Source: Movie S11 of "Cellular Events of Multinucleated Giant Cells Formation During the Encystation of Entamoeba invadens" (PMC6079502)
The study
The authors put trophozoites of the reptilian parasite E. invadens (strain IP-1) into a glucose-free, diluted medium at 25°C, which induces encystation. Rare multinucleated giant cells appear in these cultures, and the authors use microscopy to study their behaviour and their nuclei.

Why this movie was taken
It is one of a set showing the nuclei of giant cells taken at different times of encystation; this one is listed as a motile giant cell from a 48-hour culture. Single panel, grey transmitted-light image with bright white nuclear signal. The live-cell nuclear dye in the methods is Hoechst 33342, so the white spots are presumably Hoechst-stained DNA. The printed clock runs from 00:00 to 06:27 min (apparently minutes:seconds). Scale bar 20 µm. Unsure: the identification rests mainly on the file number, and the text and supplement number some movies differently; whether the cell is confined under a coverslip is not stated; other cells in the field are not labelled.

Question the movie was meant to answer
Where are the nuclei within a living, motile giant cell, and does their arrangement change over time?

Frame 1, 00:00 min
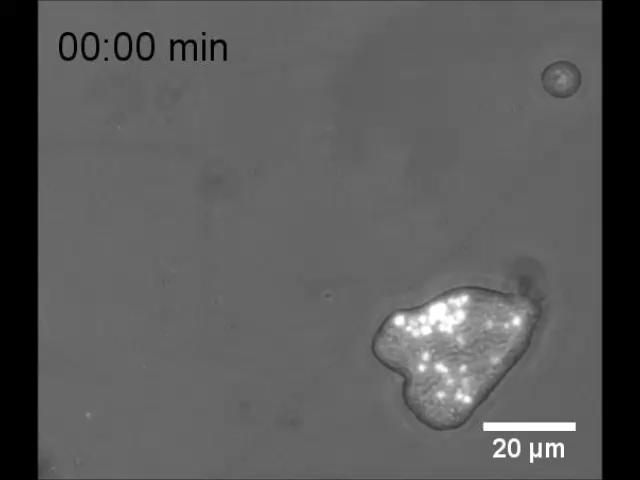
The cell is an *Entamoeba invadens* giant cell, a single amoeba holding many nuclei in one shared cytoplasm. In *Entamoeba* a trophozoite normally has one nucleus and a mature cyst about four (PMC8074197). In the glucose-free, diluted medium most trophozoites are expected to round up and build a chitin wall, but this cell, 48 hours in, is unwalled in shape: it is about 38 µm long and 27 µm wide, irregular and spread into two blunt lobes.

In *Entamoeba* generally, actin and myosin contract the cortex, mainly at the rear, and the resulting pressure fills blebs and broad pseudopods (PMC11302856). Work on *E. histolytica* finds no microtubule structures except the mitotic spindle (PMC13071381), so nuclei are probably carried by cytoplasmic flow rather than held on a cytoplasmic microtubule scaffold. The movie tests whether they keep their places as the cell crawls.

At the start, the nuclei, presumably Hoechst-stained, are unevenly distributed. Many crowd under one margin, extending into the base of one lobe; a looser group occupies the other lobe, and a few lie near the opposite corner. At least 28 spots can be told apart and more are merged in the crowd, so the total is probably above 30, although small spots need not be whole nuclei. Both lobe tips are almost free of nuclei. Dark material clings to the opposite corner, possibly the rear, but one frame cannot establish polarity. The small round neighbour, about 9 µm wide, shows no bright nuclear spot and may be a cyst or a rounded trophozoite.

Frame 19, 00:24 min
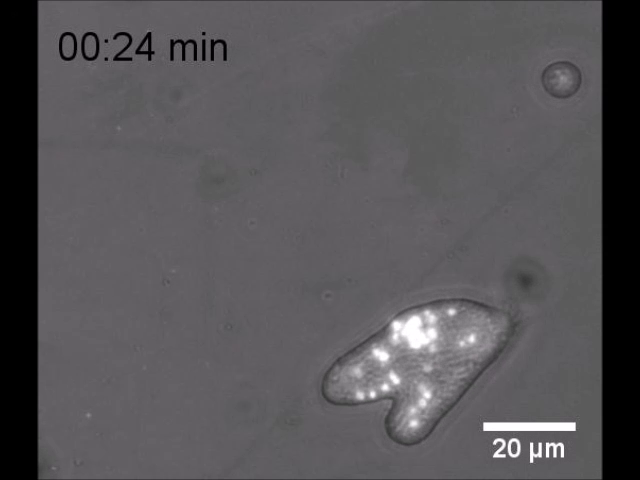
The giant cell is crawling: it extends the lobe beside the dense nuclear cluster by about 14 µm, mostly after the first 6 s, while the second lobe narrows and advances less. The opposite corner moves in by about 7 µm and leaves the dark material behind, confirming that corner as the rear. Contraction there is probably driving fluid cytoplasm forward, though actin and myosin are not labelled.

The nuclei do not travel as one set. The looser group divides at the cleft: one row streams into the leading lobe, its foremost nucleus moving about as far as the tip, while another lines up along the narrowing second lobe. A pair near the rear moves forward faster than the rear edge. Most of the dense cluster stays together and moves only about 6 µm, so it now sits behind the leading lobe. Its forward edge gives way, however: after about 00:12 a bright pair separates and travels roughly 9-11 µm in all, into the lobe. This fits nuclei being carried by uneven flow, with the rest of the cluster probably in slower, stiffer cytoplasm or loosely held at the cortex.

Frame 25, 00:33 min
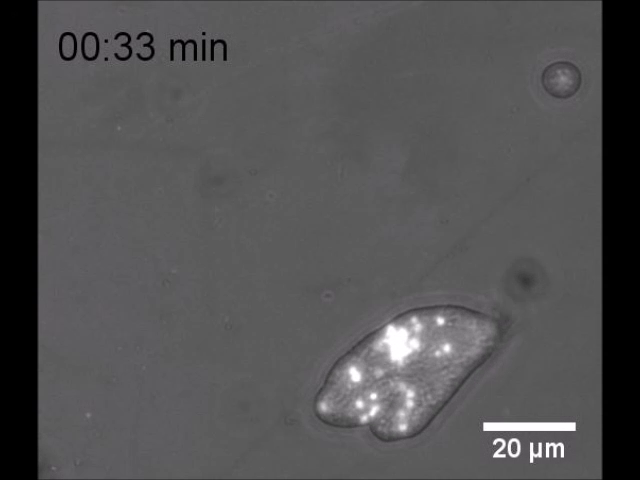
The giant cell has slowed its forward extension and is merging its two lobes into one broad front. The leading lobe widens and turns toward the second lobe, advancing only a few micrometres, while the second lobe's tip shifts sideways toward it. By 00:30 the cleft is reduced to a notch; the image cannot tell whether cytoplasm filled it or the two surfaces are pressed together. The rear moves in only about 2-3 µm.

Nuclei still travel forward inside this nearly stalled outline. A bright pair in the leading lobe moves about 7 µm, and a fainter spot reaches the previously nucleus-free tip. The row beside the cleft breaks its line, while the second lobe's row curves around the cleft's former position. The dense cluster stays together but moves about 5 µm in 9 s, roughly twice its earlier average speed. That weakens the idea that it is held at the cortex and favours transport as a cohesive clump, probably in the same cytoplasmic flow.

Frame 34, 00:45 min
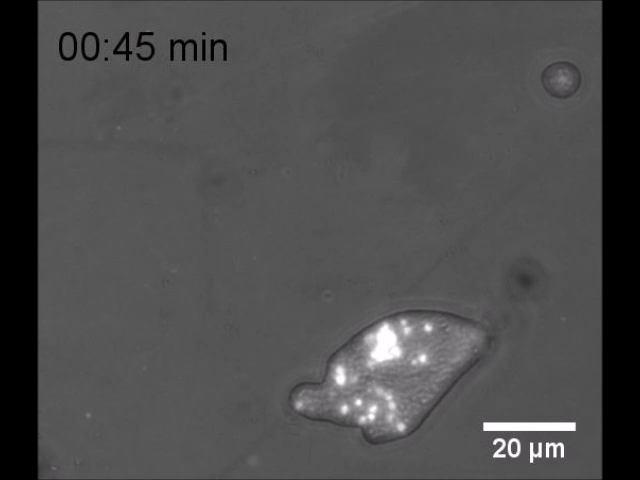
The giant cell replaces its broad front with one narrow pseudopod. The leading tip tapers by 00:36, then swells into a blunt finger about 8 µm wide, advancing roughly 6 µm in 12 s while the rear moves in about 4 µm and the second lobe's tip barely shifts. Probably the cortex yields at one spot and internal pressure pushes cytoplasm through it. That would resemble the bleb- and pressure-filled pseudopods of *E. histolytica* (PMC11302856), but the cortex is unlabelled.

Only the faint spot already at the tip rides out with the finger, moving about 5 µm. The bright pair moves about 3 µm but stays at the shoulder beside the finger's base, and the cohesive cluster also slows to about 3 µm. Near the rear, another pair covers about 5 µm, outpacing the edge behind it. The arc of nuclei closes toward its neighbours across the former cleft with no dark boundary visible between them, favouring continuous cytoplasm there without proving it.

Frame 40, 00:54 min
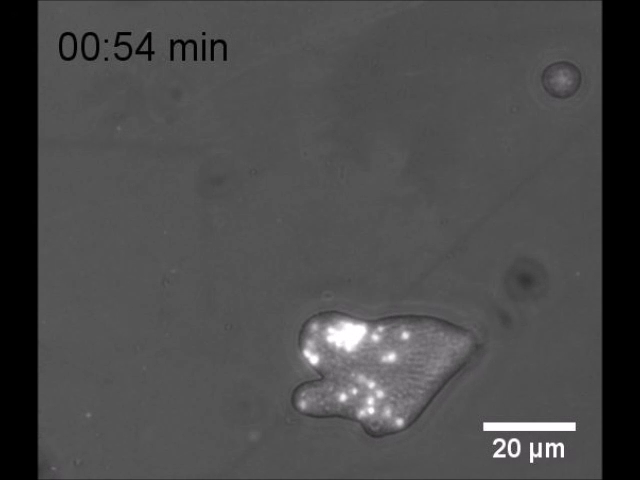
The giant cell abandons its finger and opens a second outlet beside the nuclear cluster. By 00:48 the cortex there bulges, and by 00:54 it has become a rounded lobe reaching roughly 10 µm beyond the old margin, with a new cleft separating it from the finger. The finger stops and its tip draws back slightly, while the rear moves in about 2-3 µm. Probably the cortex yielded at this new site, relieving the pressure that had driven the finger.

The nuclei report the redirected flow. The bright pair turns away from the finger and travels about 7 µm into the new lobe. The cluster follows by about 8 µm, its fastest movement so far, stretching along its path as smaller spots appear ahead of it. Nuclei behind it move 5-7 µm, whereas the finger's spot and the lowest nuclei of the second lobe barely shift. This strengthens the case for transport by local cytoplasmic flow and against firm cortical anchoring, although the cluster deforms rather than moving rigidly.

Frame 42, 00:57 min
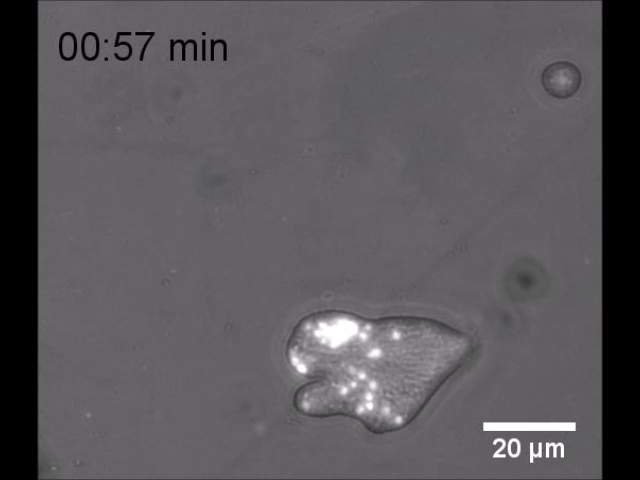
The giant cell now commits to the new lobe, while the finger stalls. The lobe's front advances about 2-3 µm in 3 s, passing the finger's tip and overhanging its base so that the cleft narrows. The finger shortens by about 0.5 µm and its single nucleus slips back by a similar amount, too little to tell whether its cytoplasm is returning to the cell body or has simply stopped. The rear moves in roughly 1-2 µm, so contraction there probably still feeds the open lobe.

The nuclei show a gradient of flow. The bright pair and the pair in mid-body each move about 3 µm, and the cluster about 2-3 µm. In the group behind the finger, nuclei nearest the lobe's base move 2-3 µm toward it, while the lowest shift 1 µm or less. Nuclei beside each other therefore move at different speeds, as expected in sheared fluid cytoplasm rather than on a rigid scaffold.

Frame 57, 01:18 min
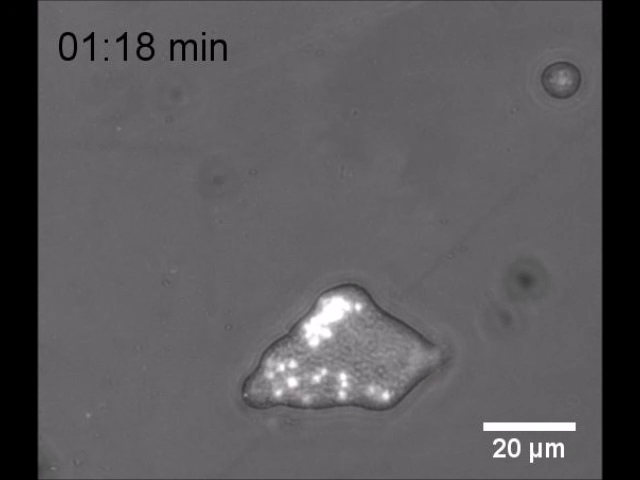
The giant cell absorbs the abandoned finger into one broad front, then begins pushing sideways. By 01:00 the new lobe has swept over the cleft, and a bright nucleus lies where the gap was, so cytoplasm now occupies that site. The finger's nucleus hardly moves as the margin passes it, so the finger was incorporated rather than withdrawn. The front advances about 7-8 µm by 01:06 and pauses; by 01:15 it narrows to a short tip while the margin beside the cluster bulges about 4-5 µm outward. The rear draws in about 7 µm overall, so contraction there may feed successive outlets.

The dense cluster gains nuclei: the mid-body pair reaches it by about 01:06, and a nucleus trailing behind closes on its edge. The cluster then shifts toward the bulge, stretching into a band along the margin. The bright pair separates and stalls instead. Flow converging on the cluster probably gathers nuclei, although adhesion between them could help hold it together.

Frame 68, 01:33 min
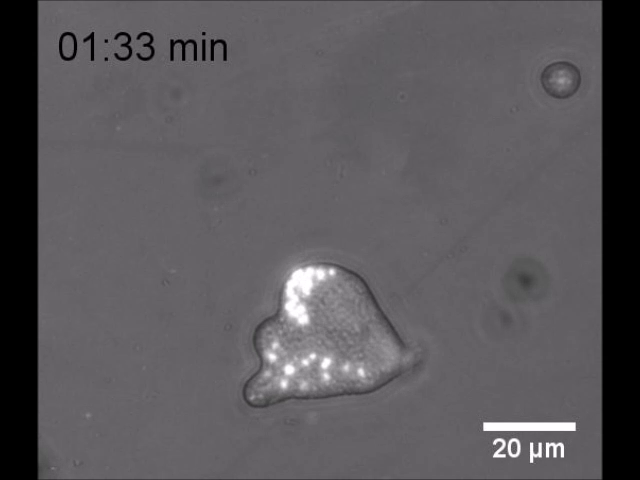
The giant cell commits to the side bulge beside the dense cluster, turning it into a broad lobe, then opens a further outlet next to it. The first lobe rises about 3 µm by 01:24, then slows and mainly widens. After 01:27 the margin between it and the old front tip swells into a rounded lobe projecting about 5 µm. The old tip stalls as a stub. The pointed rear draws in about 6 µm, so contraction there probably still supplies whichever cortical site yields.

The nuclei follow these outlets in turn. The cluster moves about 8 µm, mostly in the first 6 s, and unfolds into a curved band along the lobe's margin, resolving into individual spots. It is therefore no rigid clump, though its nuclei could still be loosely linked. From 01:27 a nucleus near the newest bulge moves about 4 µm toward it, while a neighbour deeper in moves only about 2 µm. Nuclei near the rear advance roughly 7 µm, leaving the central cytoplasm largely free of nuclei.

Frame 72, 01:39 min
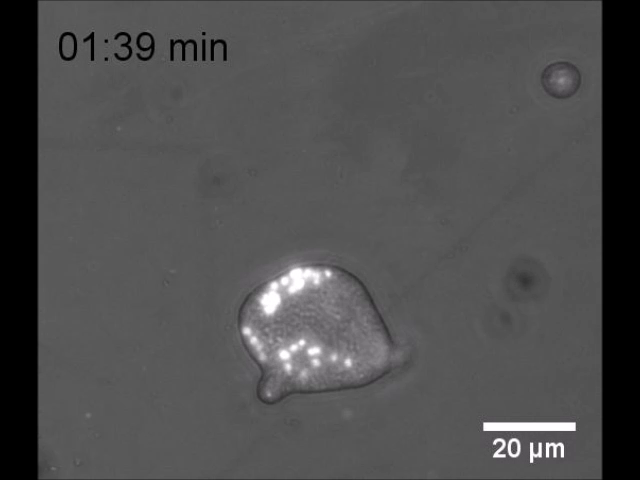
The giant cell puts its whole advance through the newest outlet, which swallows the notch beside the cluster's lobe by 01:36 and merges the two into one smooth, rounded front. The bulge advances about 3-4 µm in 6 s, while the old front tip reverses: it pinches into a small knob and pulls back about 3-4 µm toward the body. The rear also draws in about 3 µm, so the knob is probably now behaving as a second retracting site, returning cytoplasm to the body.

The nuclei spread with this redirected flow. The cluster band swings open: its end nearest the outlet moves about 6-7 µm while its far end shifts only about 1 µm, splitting it into two clumps joined by single nuclei. Any links between nuclei must therefore be loose or breakable. Nuclei in the bulge move about 6 µm and line up along its margin. Those deeper and rearward move about 3-4 µm, including one leaving the knob's base. A faint spot stays inside the knob, so not everything drains out.

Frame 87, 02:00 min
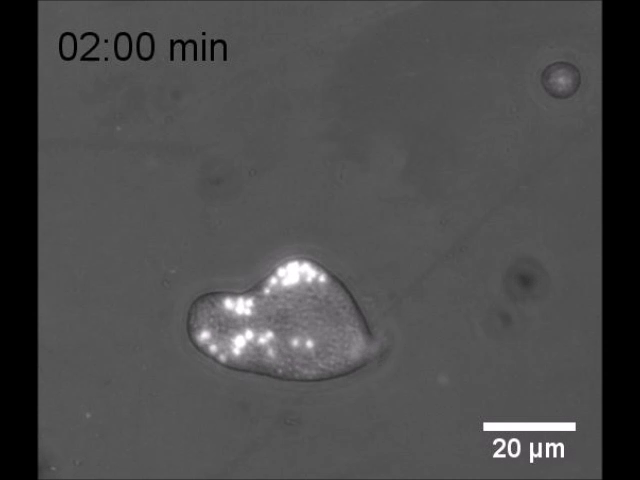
The giant cell crawls on through the newest outlet, which becomes a single tapering pseudopod. It advances about 10 µm by 01:51, then nearly stalls. In the last 3 s the lobe's flank swells about 4-5 µm and blunts the front, so the cortex probably yields there next. The knob flattens into the margin by 01:57, supporting its return to the body, and the rear draws in about 5 µm.

Nuclei in the flow's path move together: those deep in the body and even the pair nearest the rear travel about 9-10 µm, roughly keeping pace with the front and outrunning the rear edge. The cluster's two clumps part, from about 8 to 13 µm between centres. One moves about 7 µm into the pseudopod; the other shifts only 1-2 µm and stays in the old lobe, now a hump behind a new cleft. That hump is probably a stagnant pocket beside the stream, though local cortical attachment remains possible. The newly swollen flank contains no nuclei yet.

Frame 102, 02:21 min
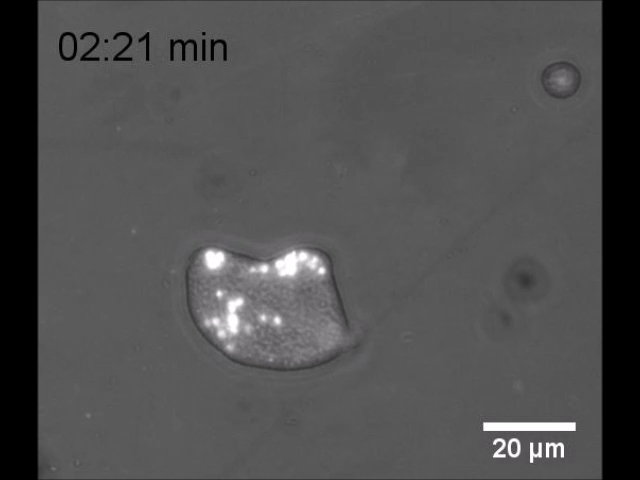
The giant cell stops pushing through its old front and steers by about a right angle through the swollen flank. It does this in two bursts: by 02:06 the flank rises about 4 µm, nearly filling the cleft beside the hump. It then almost pauses until 02:15, when it surges about 7 µm into a new lobe by 02:21. The shallow notch appears because this lobe outgrows the margin beside it. The rear draws in about 5 µm, so contraction there probably still supplies the open site.

The nuclei repeat this burst-pause-burst rhythm, as expected if cytoplasmic flow carries them. The clump from the old pseudopod moves about 4 µm, barely 1-2 µm, then 6 µm, and packs into a tight ball near the new tip. The pair nearest the rear travels about 9 µm, the deeper group about 5 µm. The hump's clump shifts only about 2 µm, consistent with a stagnant pocket, though attachment is not excluded.

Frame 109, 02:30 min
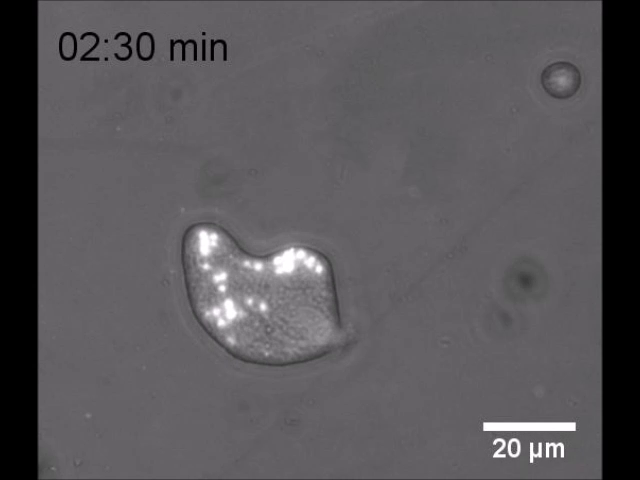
The giant cell sustains its turn, drawing the new lobe out into a blunt pseudopod about 10 µm wide. The tip advances about 5-6 µm in 9 s, with no pause this time, while the margin at the notch barely moves. The cleft deepens because the lobe grows away from it. The rear draws in only about 2 µm, so contraction elsewhere in the cortex may help feed the pseudopod.

The nuclei at the pseudopod's base move about 6-7 µm, outrunning both the tip and the leading ball, which moves about 4 µm. They string into near single file, as expected if cytoplasm speeds up entering a narrower outlet. The group behind them moves only about 3 µm, and the lowest nucleus less than 2 µm. The ball loosens into separate spots, so its tight packing was temporary. The hump's clump shifts 1 µm or less, strengthening the case for a stagnant pocket, though attachment could also hold it.

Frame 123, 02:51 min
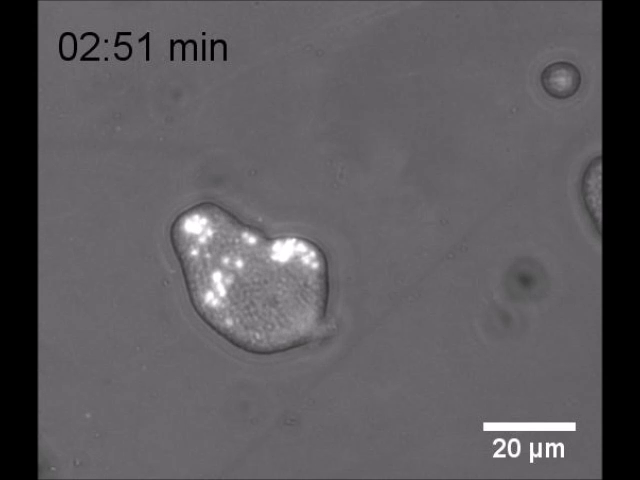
The giant cell extends its pseudopod outward until about 02:39, pauses for roughly 3 s, then redirects its advance into the flank facing the hump. The tip gains about 3 µm before the pause. Afterward its outer side stalls while the inner flank swells and the cleft margin moves out about 3 µm, leaving only a shallow notch. Probably the cortex yields along that flank, fed by contraction as the rear draws in about 4 µm.

The nuclei again register this change of outlet. A mid-body pair covers about 4-5 µm in the first 12 s, then 6 µm in the last 9 s, and the cleft pair also speeds up toward the filling notch. The leading ball repacks tightly, then moves less than 2 µm after the pause, as expected near a stalled tip. The hump's clump moves about 2-3 µm, roughly with the hump itself, so this cannot separate stagnant cytoplasm from attachment.

A large granular cell, probably another amoeba, enters the field.

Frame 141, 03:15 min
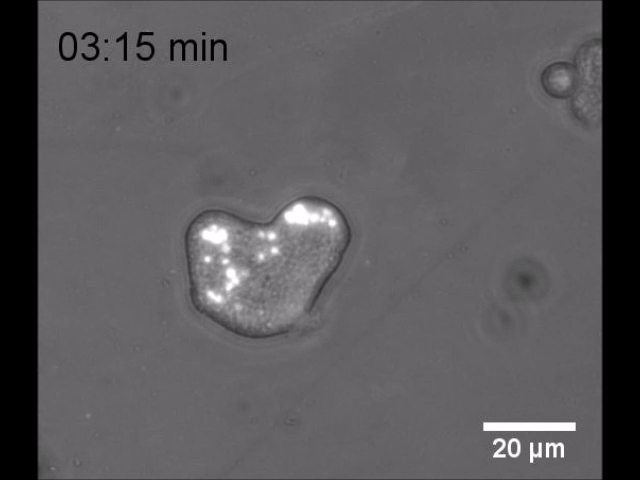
The giant cell reverses the hump's fate: the hump becomes the main front while the former pseudopod retracts. Little changes until 02:57; the hump then pushes out about 6 µm by 03:06 and 2-3 µm more, as the old tip withdraws 3-4 µm. The rear draws in about 4 µm, so the hump is probably filled by both rear contraction and cytoplasm returning from the old pseudopod.

The nuclei trace that reversal. The leading ball moves back about 4-5 µm, and the mid-body pair crosses 7-8 µm toward the hump, while nuclei along the far flank move only 1-3 µm. The hump's clump moves about 8 µm with its front, ending as a row under the margin. It was therefore not fixed in place, although attachment to the moving cortex remains possible.

The granular neighbour, probably an ordinary amoeba since one bright spot shows within it, crawls up against the small round cell.

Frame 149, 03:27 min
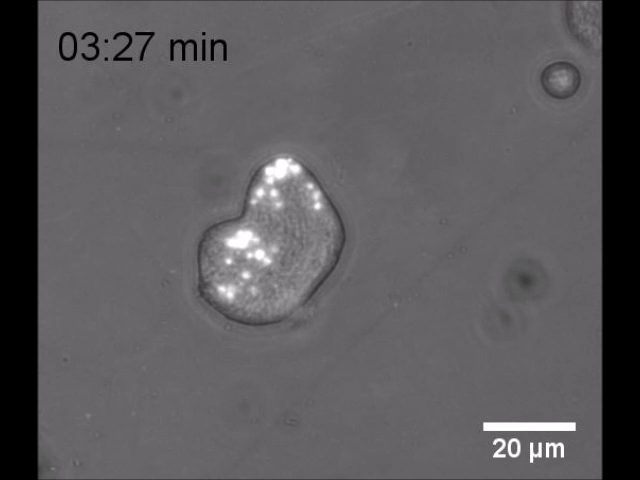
The giant cell draws the former hump out into a single tapering pseudopod, whose tip travels about 10 µm and slows from roughly 3 to 1 µm per step. The old pseudopod keeps shrinking, its margin moving in about 3 µm, much like the rear. The cell is probably emptying both sites into the one open outlet.

The nuclei map that stream. The front clump rides with the tip, about 10 µm, while the other end of its row lags along the far flank at 4-5 µm, so it has no uniform tie to the moving cortex. Four nuclei entering from the body travel fastest deeper in (about 12 µm) and slower beside the cleft (7-9 µm), as expected in sheared flow. The old pseudopod's ball moves back about 6 µm, speeding up and finally turning toward the new outlet, whereas the rearmost nuclei beside the margin shift less than 3 µm.

The granular neighbour crawls off, leaving the small round cell unmoved, so their contact was brief.

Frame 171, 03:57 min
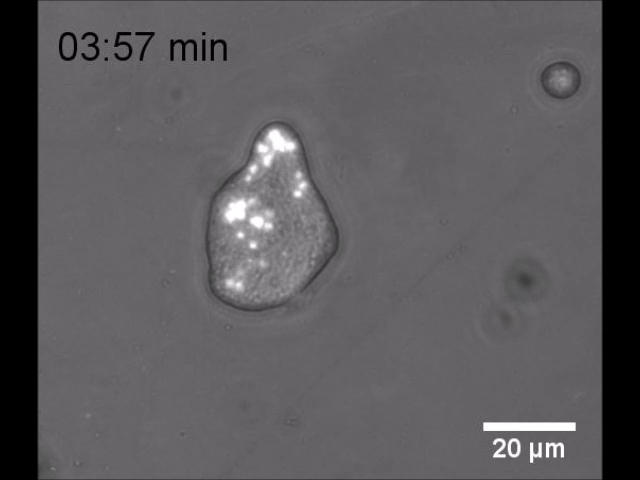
The giant cell stalls at its tip, fills the cleft and then pushes a new narrow pseudopod from the old front. By 03:36 the cleft margin has swelled outward several micrometres into a straight flank, while the tip gains 1 µm or less. What remained of the old pseudopod is therefore absorbed into the body as the cleft fills, rather than drawn in further. The tip then creeps about 3 µm by 03:51 and surges 3-4 µm in the last 6 s as a finger about 10 µm wide. The rear draws in about 3 µm, and the far flank pinches inward beside the finger, so contraction at both sites probably feeds it.

The nuclei share this rhythm. The mid-body group and the old pseudopod's ball advance about 3 µm during filling, slow, then speed up again, 6-7 µm in all. The far-flank trio barely moves until the surge, then shifts about 3 µm forward and inward. Nuclei beside the old cleft string out toward the finger, as expected in flow funnelling into a narrow outlet, while the rearmost merely keep pace with the rear margin.

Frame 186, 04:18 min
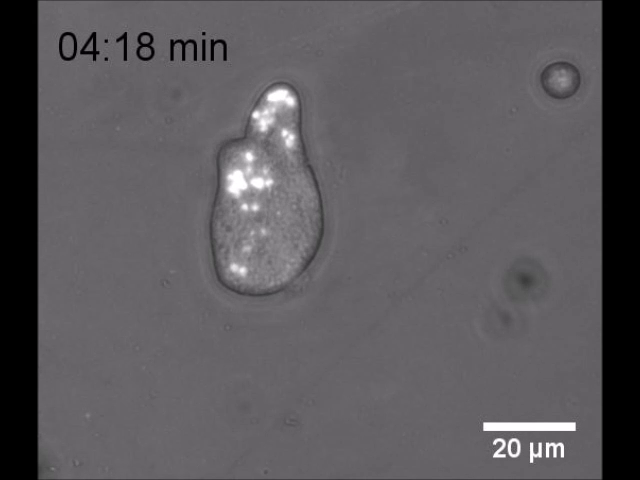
The giant cell first drives its finger-like pseudopod forward, then diverts part of the flow through a new outlet at the finger's base. The tip gains about 2 µm per 3 s until 04:03, then slows to about 1 µm or less, for 8-9 µm in all. By 04:12 the filled-cleft flank swells into a rounded bump, which widens to about 5 µm beyond its old margin. The cortex probably yields there, lowering the pressure available to the finger. The rear draws in about 3 µm and the far flank's corner about 4 µm, so both probably contribute by contracting.

The nuclei report the switch. Before it, the far-flank trio streams into the finger, moving 10-11 µm by the end of the interval and outpacing the tip, while the bright body cluster creeps at about 0.7 µm per 3 s. As the bump opens, the cluster speeds up to about 1.2 µm per 3 s, and the pair behind it accelerates too. Two nuclei at the finger's base stop and remain in the new shoulder, probably outside the finger's main stream. The rearmost pair still only keeps pace with the rear.

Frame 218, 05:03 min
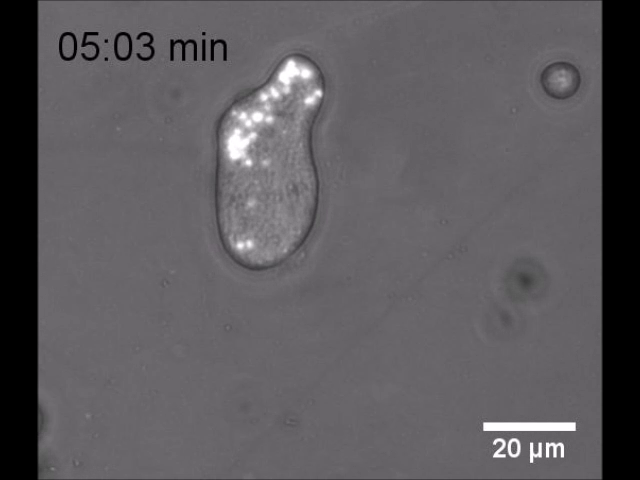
The giant cell first feeds both outlets at once, then stops its finger and routes the advance into the flank beside it. The finger bends toward the far flank as its tip gains about 7-8 µm by 04:48, then stalls. Meanwhile the shoulder rises, and the notch between them fills into a sloping margin. The rear keeps drawing in, about 3 µm before the stall and 2-3 µm in the 15 s after it, so rear contraction probably supplies the filling.

The nuclei show that the interior does not stall with the tip. A faint mid-body nucleus streams forward, about 15 µm in all, and catches the bright cluster. The cluster moves only about 8 µm, at a fairly steady 0.15-0.18 µm/s that does not drop when the tip stops, while the rearmost pair merely keeps pace with the rear. This fits faster flow in the cell's interior than near its margin. The finger's trailing nuclei string out as the shoulder's nuclei close the gap, leaving one nearly continuous arc from cluster to tip.

